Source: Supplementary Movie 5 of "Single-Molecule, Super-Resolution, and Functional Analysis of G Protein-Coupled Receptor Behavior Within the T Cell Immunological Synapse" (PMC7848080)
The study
The authors image G protein-coupled receptors in primary human CD4+ T cell blasts that form a contact (immunological synapse) on a flat supported lipid bilayer standing in for an antigen-presenting cell, and test what the receptors contribute to T cell activation.

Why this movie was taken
After work on the receptor CXCR4, five other receptors were compared. Panels, left to right, are labelled CCR7, CXCR3, CXCR5, GPR183 and S1PR1; each shows a cell expressing that receptor fused to HaloTag, live, about 10 min after activation on a bilayer carrying ICAM1 and anti-CD3 (UCHT1) Fab'. TIRF microscopy shows only fluorescence close to the bilayer. The single colour scale (black-blue-white) shows HaloTag signal, labelled with a far-red dye; brighter means more signal. Tracking videos were taken at 50 ms per frame; the printed clock runs 00:00 to 00:07, apparently min:s. Scale bar 5 µm.

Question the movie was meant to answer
Where is each receptor in the contact, how do its spots move, and do the five receptors differ?

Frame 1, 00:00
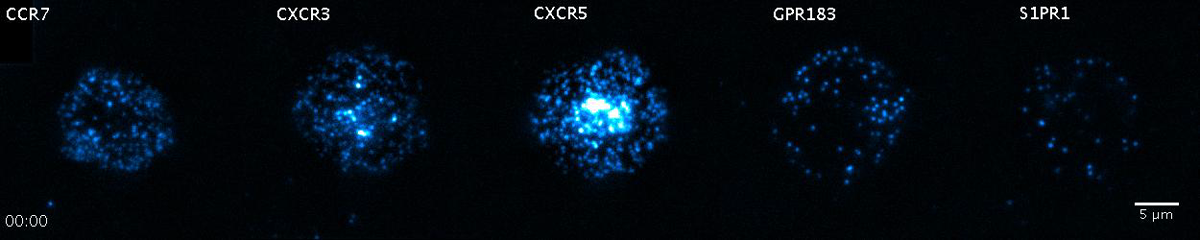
Each T cell blast has built a synapse on the bilayer: anti-CD3 Fab' engages its T cell receptors, while ICAM1 holds its integrin LFA-1. In such synapses, actin flow typically carries T cell receptor clusters inward to a central zone, where they are internalised or shed in vesicles; LFA-1 forms a surrounding ring, with dynamic actin at the outer edge. The five GPCRs normally guide migration: CCR7, CXCR3 and CXCR5 sense chemokines, GPR183 oxysterols, and S1PR1 the lipid S1P. No ligand for them is listed on this bilayer, so the movie asks how the activated cell itself arranges and moves them.

At about 10 min the cells are already spread, with contacts roughly 12–15 µm across, and the receptors differ. CXCR5 is concentrated in dense central patches, with many separate spots around them; these may be receptor held in the central membrane or in vesicles just above it, which TIRF cannot separate. CXCR3 shows a few brighter central clusters within a broad scatter. CCR7 is dispersed, with a small sparse area near the middle. GPR183 and S1PR1 appear as sparse puncta, mostly toward the periphery, leaving the centre nearly empty. Expression level or dye labelling may explain differences in spot number, less readily the differences in position. Mobility cannot be judged yet.

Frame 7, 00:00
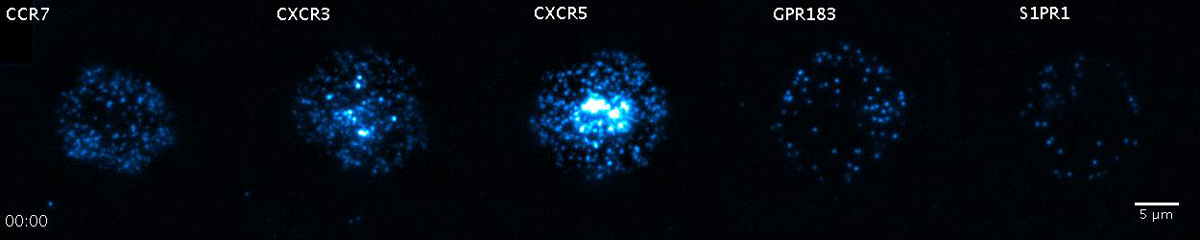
The CXCR5 cell separates its receptor into two pools that behave differently. The dense central patches keep their shape and position, while many separate spots around them rearrange from one frame to the next. At 50 ms per frame only about 0.3 s has passed, so this fast shuffling fits receptors diffusing in the plasma membrane. Actin flow in T cell synapses, at roughly 0.1 µm/s, would carry a spot only a few hundredths of a micrometre in that time. The steady patches are probably receptor trapped in central membrane or held in vesicles docked close above it; steadiness alone cannot say which.

CXCR3 shows a milder version, with its brighter central clusters staying put amid a changing scatter. CCR7, GPR183 and S1PR1 spots shift or flicker locally, but their sparse centres do not fill in. Some S1PR1 spots dim or vanish, which dye bleaching could explain as readily as receptor leaving the contact.

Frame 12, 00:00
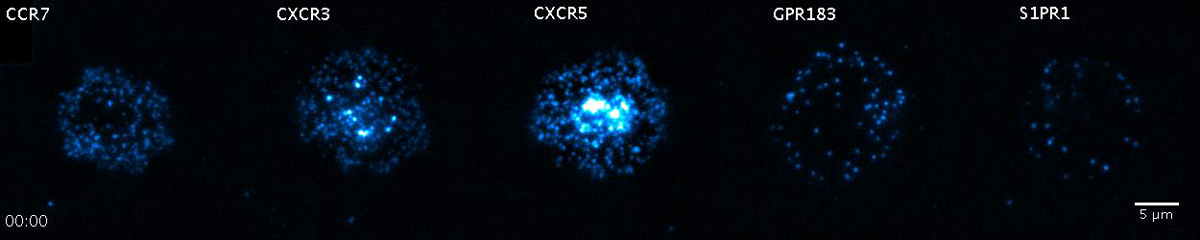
The CXCR5 cell holds some receptor in place outside its central patches too, so my earlier split into a steady centre and a mobile surround was too simple. Over about another quarter second, the central patches keep their outline. Two brighter spots, one just outside the centre and one further toward the edge, also stay put while dimmer neighbours shift, merge or fade. The steady spots could be small receptor clusters tied to the cortex, clathrin-coated pits or vesicles near the membrane; the dimmer ones still fit individual receptors or small groups diffusing in the membrane.

The CCR7 cell holds receptor too: within and around its sparse central area, several compact spots have kept their places since the start, while denser signal toward the edge shuffles. So CCR7 is not simply excluded from the centre; some of it is retained there at low density, and TIRF would lose more where membrane lifts from the bilayer.

GPR183 is sparse enough to follow spot by spot. Several spots, including some inside the ring, remain near their starting positions while others shift, suggesting slow or confined motion for part of this receptor. CXCR3's bright clusters persist.

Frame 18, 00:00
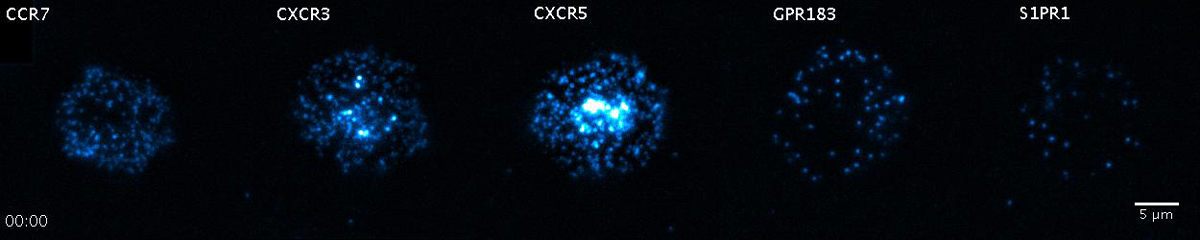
The CXCR5 cell keeps its central pool in place while receptors held outside it creep inward. In the 0.85 s since the start, the longer-lived outer spots have shifted toward the centre at about 0.09 µm/s on average, less than a tenth of a micrometre each. Actin in T cell synapses on bilayers flows inward at a similar mean speed, 0.088 µm/s (PMC2912367), so these receptors are probably coupled to the moving cortex, though contraction of the whole contact could also draw them in; no actin marker is shown. Dim CXCR5 spots briefly overlap and separate, as diffusion would produce, and over so short a time that shuffling hides any slow drift.

The steady spot nearer the edge keeps its position but loses about a third of its signal within 0.1 s. A few receptors leaving, or a few dyes bleaching or blinking, would be enough; the site itself persists, so its loss is partial.

GPR183 and S1PR1 keep several spots near their earlier positions, and CCR7's sparse centre still does not fill, so the receptors' distinct arrangements outlast the local exchange.

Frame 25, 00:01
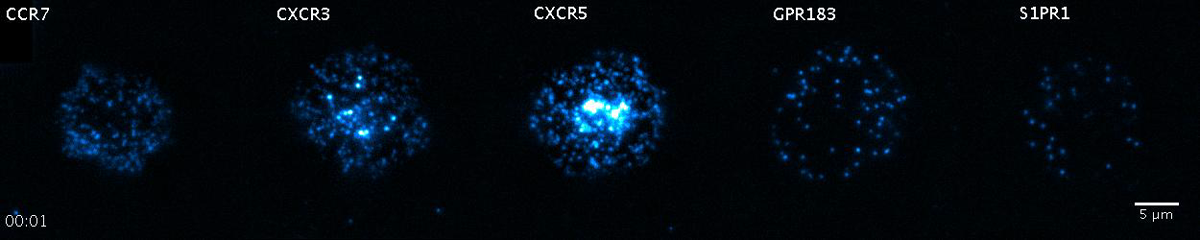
The CXCR5 cell holds receptor far more loosely near the edge than at the centre. Over roughly a third of a second, a compact bright patch near the edge stretches and then breaks into a chain of separate spots. A single vesicle would be expected to move or vanish as one unit, so this was probably a loose group, or neighbouring receptors overlapping by chance, that diffused apart. Another peripheral spot also loses its compact shape, while on the same side as the persistent spot below the centre, but closer to the edge, scattered signal gathers into a brighter spot. Brightness alone therefore does not mark a stable cluster.

The central patches and that persistent spot keep their places, so their receptor is held for at least about a second, by tethering or in vesicles. CXCR3's bright clusters do the same at lower abundance. GPR183 also keeps several inner spots, whereas CCR7 reshuffles around a centre that stays sparse. S1PR1 remains few and mostly peripheral.

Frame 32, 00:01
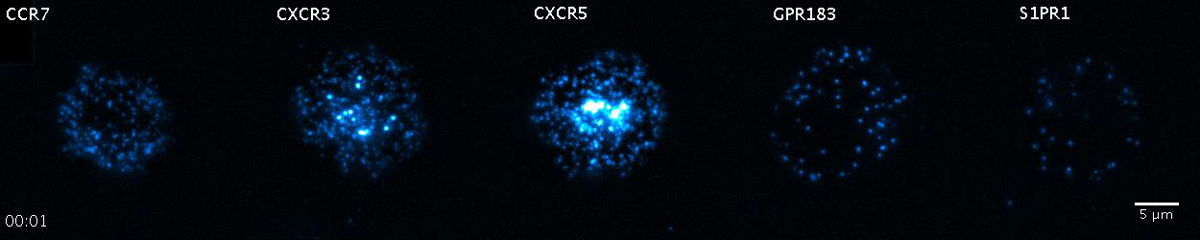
The CXCR3 cell holds part of its receptor at fixed sites while the rest moves freely. Over roughly a third of a second, the bright pairs and single spots keep their positions and spacing while the dim scatter around them rearranges almost completely. Independently diffusing receptors would change those spacings, so each bright spot is probably several receptors in a tethered cluster, clathrin-coated pit or docked vesicle. My earlier "central clusters" was too narrow: several sit about midway to the edge, so holding is not unique to the centre.

These sites are not all uniform. One spot in the central group fades and recovers in place, as a few blinking dyes or small vertical vesicle movement could produce. Near the edge, dim signal gathers into a spot that stays for a few frames, then spreads, suggesting brief confinement or chance overlap.

CXCR5's central patches and several inner GPR183 spots remain fixed, and CCR7's centre stays sparse. S1PR1 still shows no central build-up.

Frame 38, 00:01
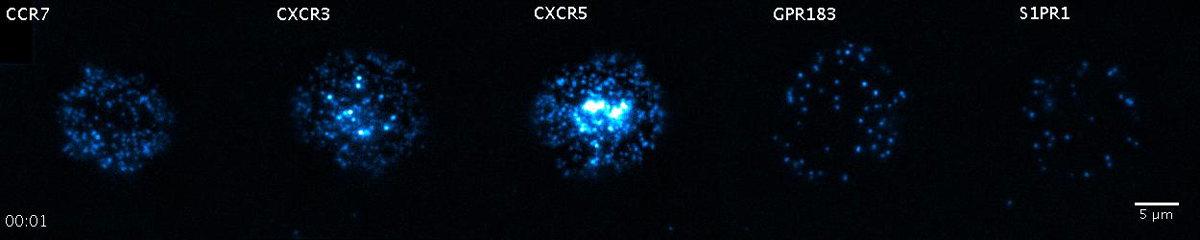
The CXCR3 cell continues to hold receptor at the same fixed sites for another third of a second. The pairs above and beside the centre keep their spacing, while dim receptor around them reshuffles. A membrane protein diffusing at about 0.1 µm²/s, a plausible rate for a free GPCR, would typically move about 0.3–0.4 µm in that time, so these sites are strongly confined.

Their contents still vary: one site in the central group dims within about 0.1 s without moving and recovers only partly, as loss of a few receptors, dye blinking or bleaching could produce. The brightest patch keeps its main spot while its dimmer flank changes shape, so it is probably two or more neighbouring sites rather than one. Fainter signal stays denser between these central sites, perhaps mobile receptor or vesicles slightly deeper in the TIRF layer.

The CCR7 cell keeps its own held spots within and beside its sparse centre, some now in place for almost two seconds, so low density there does not mean that receptor cannot stay. CXCR5's central patches and GPR183's inner spots hold, and S1PR1 stays mostly peripheral.

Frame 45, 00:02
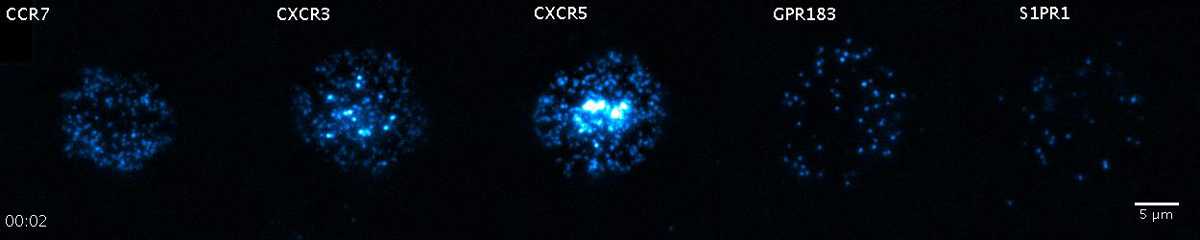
The CXCR5 cell holds receptor at a graded set of sites, not only in its brightest patches. Over about a third of a second, the two main patches keep their places, and so do several dimmer sites along the lower margin of the central zone. The compact spot below them also persists and brightens, extending its hold past two seconds. These sites could be tethered receptor clusters or vesicles beneath the membrane.

Nearer the edge, two brighter sites stay in place but change shape and intensity, while dim neighbours rearrange around them. My earlier contrast between firm central and loose peripheral holding was therefore too sharp: some outer sites last, perhaps as small areas that receptors enter and leave. Overlapping spots or dye blinking could add to their flicker.

CXCR3 keeps its fixed pairs, and GPR183 keeps several inner spots. CCR7 also retains compact spots inside its sparse centre while its denser rim reshuffles. Several S1PR1 spots on one side dim, which bleaching could explain as well as loss from the contact.

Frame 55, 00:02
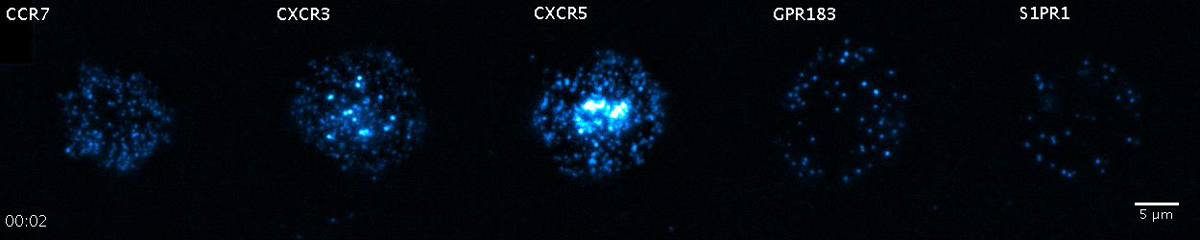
The CXCR5 cell keeps its central receptor in one organised zone while longer-lived spots around it continue to move slowly inward. Since the start, 2.7 s ago, those spots have drifted toward the centre at about 0.08 µm/s on average, too slowly to see by eye within the latest 0.4 s. The two main patches stay fixed, as do the smaller sites below them, and dimmer signal fills the space between. This could be a field of tethered clusters, or vesicles gathered under the synapse centre. The site at the lower corner of this zone brightens modestly without moving, perhaps by gaining receptor or sinking slightly closer to the bilayer. The compact spot below the zone loses about a quarter of its signal but remains, as bleaching or loss of a few receptors would produce.

Nearer the edge, dim CXCR5 spots merge and separate rapidly, so most receptor there still appears to diffuse, with the slow drift clearest in held spots.

CXCR3's pairs and GPR183's inner spots hold. S1PR1 keeps distinct peripheral spots on the side that dimmed earlier, so that dimming does not amount to steady loss there.

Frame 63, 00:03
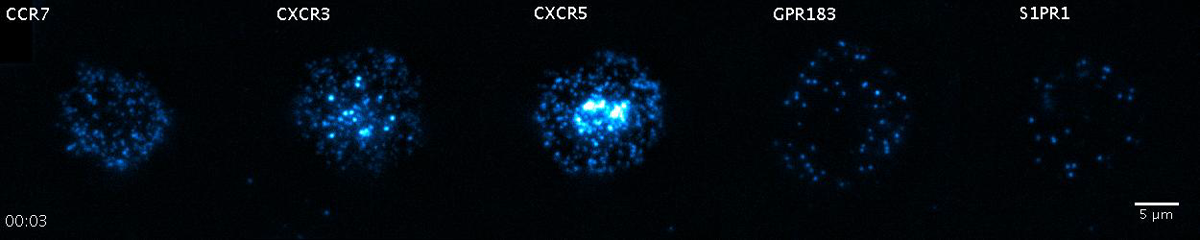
The CXCR5 cell keeps its central zone in place while the receptor signal within it shifts between fixed sites. Over about 0.4 s, one site on the zone's side margin and another along its lower margin brighten and stay bright for several frames, while the lower-corner site that brightened earlier now stands out less. One of the two main patches also sharpens into a brighter outer prong. No bright spot is seen travelling in from the surroundings, so the sites probably gained a few nearby receptors, or vesicles there moved slightly closer to the bilayer; dye blinking could add to it.

Toward the edge, one CXCR5 site flickers but stays put throughout, supporting lasting outer holding. On another side, dim spots crowd into a short band in the last few frames, too recent to call a stable cluster.

CXCR3's pairs and GPR183's inner spots still hold. S1PR1 stays mainly peripheral, and CCR7's centre contains only scattered dim spots.

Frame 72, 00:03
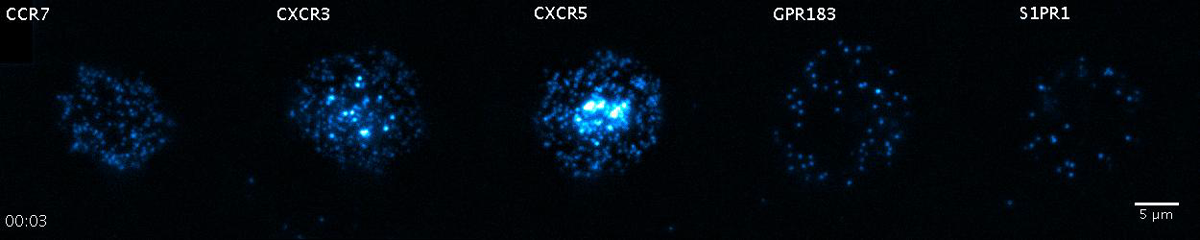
The CXCR5 cell now seems to hold receptor at the edge where dim spots had crowded into a band. Over about 0.4 s, the band's outer part disperses while its inner part gathers into a compact patch that changes shape but stays in place. That is long enough to suggest a confining area receptors enter and leave, though chance overlap within a dense region remains possible. Other outer groups scatter. One outer spot gives way to a short streak about 2 µm long, probably several neighbouring receptors in a line, since a single receptor would have to move implausibly fast to draw it in one exposure.

The two central margin sites that brightened earlier stay bright, so that gain is less likely to be brief dye blinking. The spot below the central zone also persists, now held for more than three seconds.

The CCR7 cell also moves its longer-lived spots inward, at roughly 0.1 µm/s over the last second or so, and signal in its outer rim has been falling. Its cortex is therefore probably drawing held receptor toward the sparse centre, or the contact is contracting. CXCR3's pairs and most of GPR183's inner spots hold, and S1PR1 still does not build up centrally.

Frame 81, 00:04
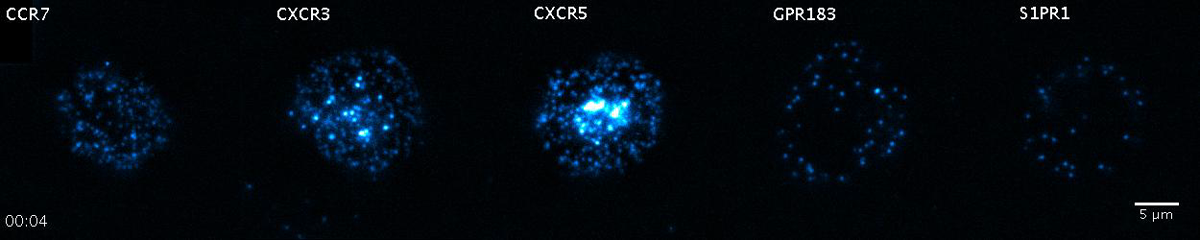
The CXCR5 cell keeps its central zone in place for another 0.4 s or so. The spot below the zone dims by about a quarter, then brightens again at the same site, so this was not simple bleaching or permanent departure. Held now for about four seconds, it probably marks a site that exchanges a few receptors or a vesicle moving slightly up and down, though blinking dyes would look similar. It also sits about 0.2 µm closer to the central zone than at the start, so holding here does not mean fixed to the bilayer: the site is probably being carried slowly inward with the cortex. The lower-margin site stays bright. The side-margin site dims only at the end, too briefly to call a loss.

Near the edge, one CXCR5 patch loosens and regathers without leaving its place, strengthening the idea of an area that confines receptors only loosely. On the opposite side, dim signal collects into a spot lasting about 0.2 s, so confinement or chance overlap both remain possible.

CXCR3's pairs hold. CCR7's slower spots keep moving inward, and GPR183 and S1PR1 show no central accumulation.

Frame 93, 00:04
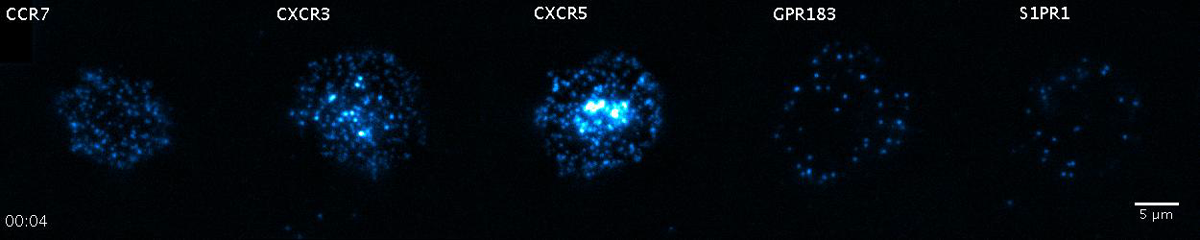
The CXCR3 cell still holds receptor at fixed sites, but several of them lose signal while staying in place. Over roughly half a second, the pair above the centre and the central group keep their spacing, extending the hold on these sites to more than three seconds. A spot below and to one side of the centre stays put and fades over about 0.3 s to less than half its signal. Across the cell, another dims but remains. The brightest patch loses much of its second spot while its main spot persists, supporting my view that these are neighbouring sites. Such losses suggest few labelled receptors per site, lost by bleaching, blinking or release; no bright spot is seen travelling away.

The upper side pair merges into one compact spot, brightens, and then lengthens without leaving its place, probably receptors moving within a confined area or dyes blinking unequally.

CXCR5's central patches hold. CCR7's rim has dimmed since the start while its sparse centre has not, a difference bleaching alone would not produce, and GPR183 and S1PR1 remain without central accumulation.

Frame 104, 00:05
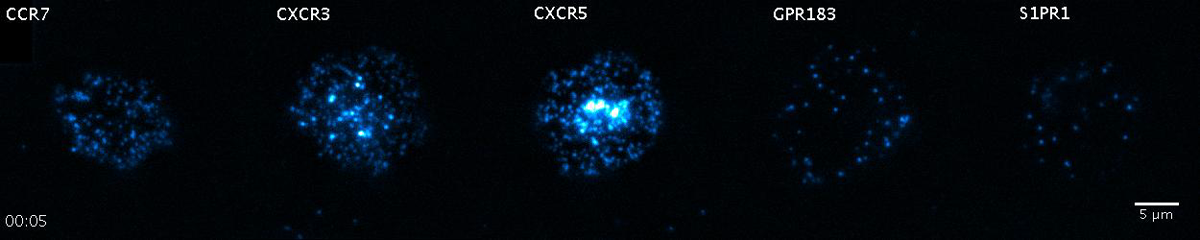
The CXCR3 cell regains receptor signal at a fixed site while its other holding sites stay in place. The spot below and to one side of the centre that had just faded starts to return within about 0.1 s, then brightens over half a second to its former level without moving. That loss was therefore not simply bleaching. The site may have taken up nearby receptors, a vesicle may have moved closer to the bilayer, or dyes may have recovered from a dark state. The main spot of the brightest patch and both pairs hold, now for almost four seconds.

In the last frame, a faint line about 3 µm long reaches the pair above the centre; it could be receptors in a chance row or on a thin membrane tubule.

The GPR183 cell brings at least two separate spots together at one edge. They merge into a single brighter spot for about 0.2 s and then begin to part, so the brightening is a meeting of mobile receptors rather than a new cluster. CXCR5's central zone persists, and S1PR1 remains mainly peripheral.

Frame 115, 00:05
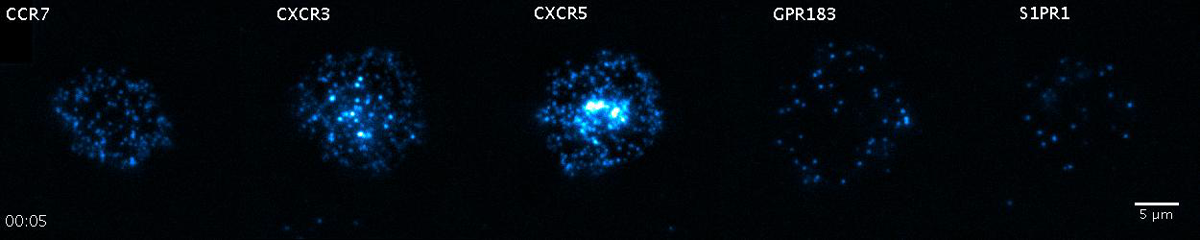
The CXCR3 cell gains a new receptor site where almost no signal stood before. Between the pair above the centre and the central group, a compact spot rises from background to nearly full brightness in about 0.2 s and then stays in one place to the end of this interval. No bright spot is seen travelling there. A vesicle arriving at the membrane from inside the cell would explain sudden appearance and holding; receptor captured from dim neighbours or a dye leaving a dark state could also do so. The faint line that had reached the pair does not persist, making a chance row of receptors more likely than a stable tubule.

The CXCR5 cell keeps mobile receptor sparse in a gap between its central zone and the edge: dim spots reshuffle around it, yet few appear inside. Membrane lifted from the bilayer, or a barrier to diffusion, could produce this. Within the central zone, a site beside one main patch brightens while the patch's outer prong fades, so held sites change locally.

The GPR183 cell's bright edge spot resolves into four neighbouring spots that part and meet again within about 1 µm, as loosely confined receptors would. Several S1PR1 spots stay near their starting positions, and CCR7's brighter edge group disperses.

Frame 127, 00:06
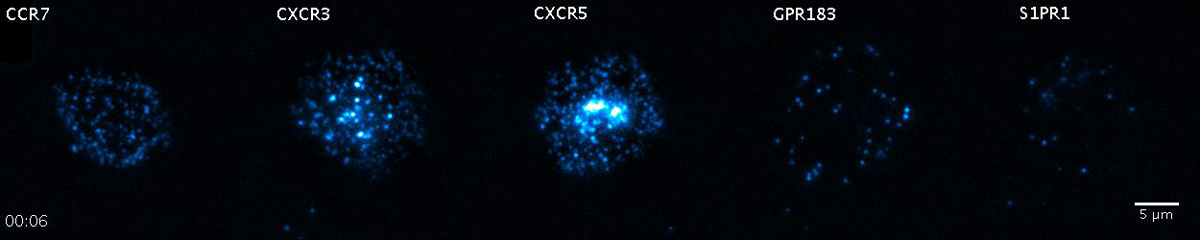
The CXCR3 cell keeps its newly gained site between the upper pair and the central group, and the site brightens by about a third within 0.1 s near the end without moving. It has now been held for about a second, so it is a lasting site rather than a flicker; a second receptor or vesicle joining, or a small move toward the bilayer, could add the extra signal.

The CXCR5 cell keeps the gap between its central zone and outer edge nearly empty for another 0.6 s, while dim receptors reshuffle around it. Free diffusion should have filled a chance gap in that time, so a local cause is likelier: probably membrane lifted from the bilayer, or a barrier to entry. The spot below the central zone remains, weaker and now over 0.5 µm closer to that zone than at the start.

The GPR183 cell's edge spots line up in a row of three, then partly merge, so they stay together but remain separate units. CCR7's inner contact now holds about 18% of its signal, up from 13% at the start, as expected if slow inward movement carries receptor toward the centre. Several S1PR1 spots dim, probably partly by bleaching, while a faint haze persists on one side. In other work, CD69 drives S1PR1 internalisation (PMC10154026), but no uptake is visible here.

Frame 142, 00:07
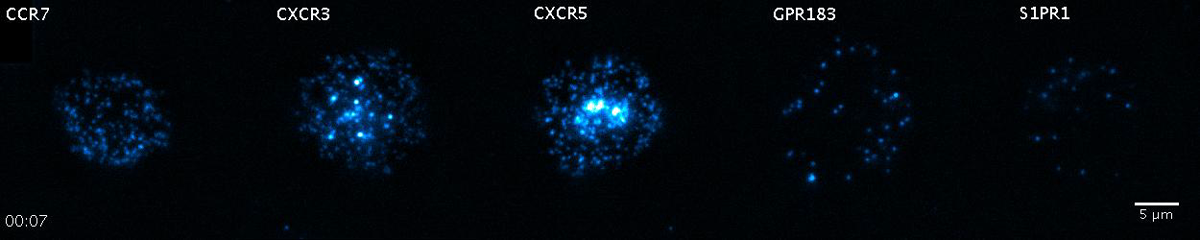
The CXCR5 cell regathers receptor at an outer holding area it has used before. Over roughly 0.7 s, dim spots just beyond the nearly empty gap collect into a compact patch that changes shape and brightness but keeps its place, within a few tenths of a micrometre of the patch seen there from about 00:03 to 00:05. A site that disperses and refills over four seconds is probably a confining area receptors enter and leave, perhaps bounded by cortical actin. The gap stays mostly dark. The two central patches hold, but the spot below them, after moving about 0.8 µm inward at roughly 0.1 µm/s, reaches the margin of the central zone and fades into it. It may have joined that zone, bleached or left the TIRF layer.

The CXCR3 cell's upper pair, steady until now, closes from about 0.8 µm apart into one brighter spot, so two held sites can come together.

The GPR183 cell's row of edge spots spaces out, so that grouping was temporary. At another edge, three spots merge into one bright spot that lasts about half a second with brief loosening. CCR7's inner contact keeps a larger share of signal than at the start, and neither GPR183 nor S1PR1 has accumulated centrally.

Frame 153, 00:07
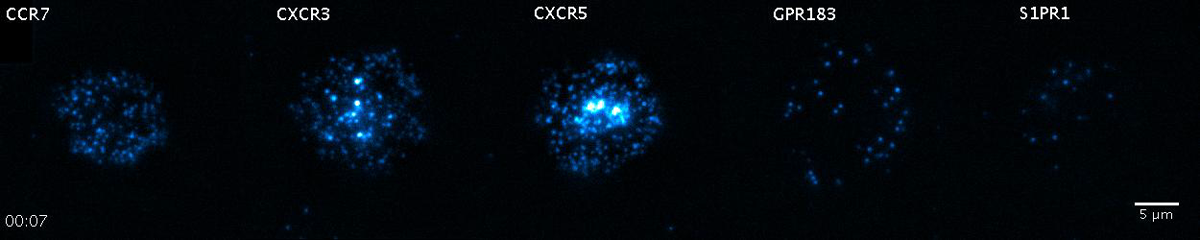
The CXCR3 cell keeps its main holding sites while individual sites change signal independently. Over about 0.5 s, the newest site, between the merged upper spot and the central group, stays bright and gains slightly. Meanwhile, a site to one side of the centre dims by about a quarter or more in place, and the one below and on the opposite side weakens a little and lengthens. One site holding its brightness while others dim argues against a general shift in focus; bleaching or loss of a few receptors per site would be enough for the dimming.

The GPR183 cell's bright edge spot stays merged for most of the interval, about 0.9 s in all since it formed, then parts within about 0.1 s into a short row of three dimmer spots. Its three starting spots are thus recovered, which fits separate receptors or small groups trapped briefly together rather than one vesicle or a stable cluster.

CXCR5's central patches remain fixed and now hold a larger share of its signal than at the start. CCR7's inner contact ends with nearly a fifth of that cell's signal, up from an eighth, while its rim has dimmed by more than half. S1PR1 loses a few more spots, with bleaching still a sufficient explanation.

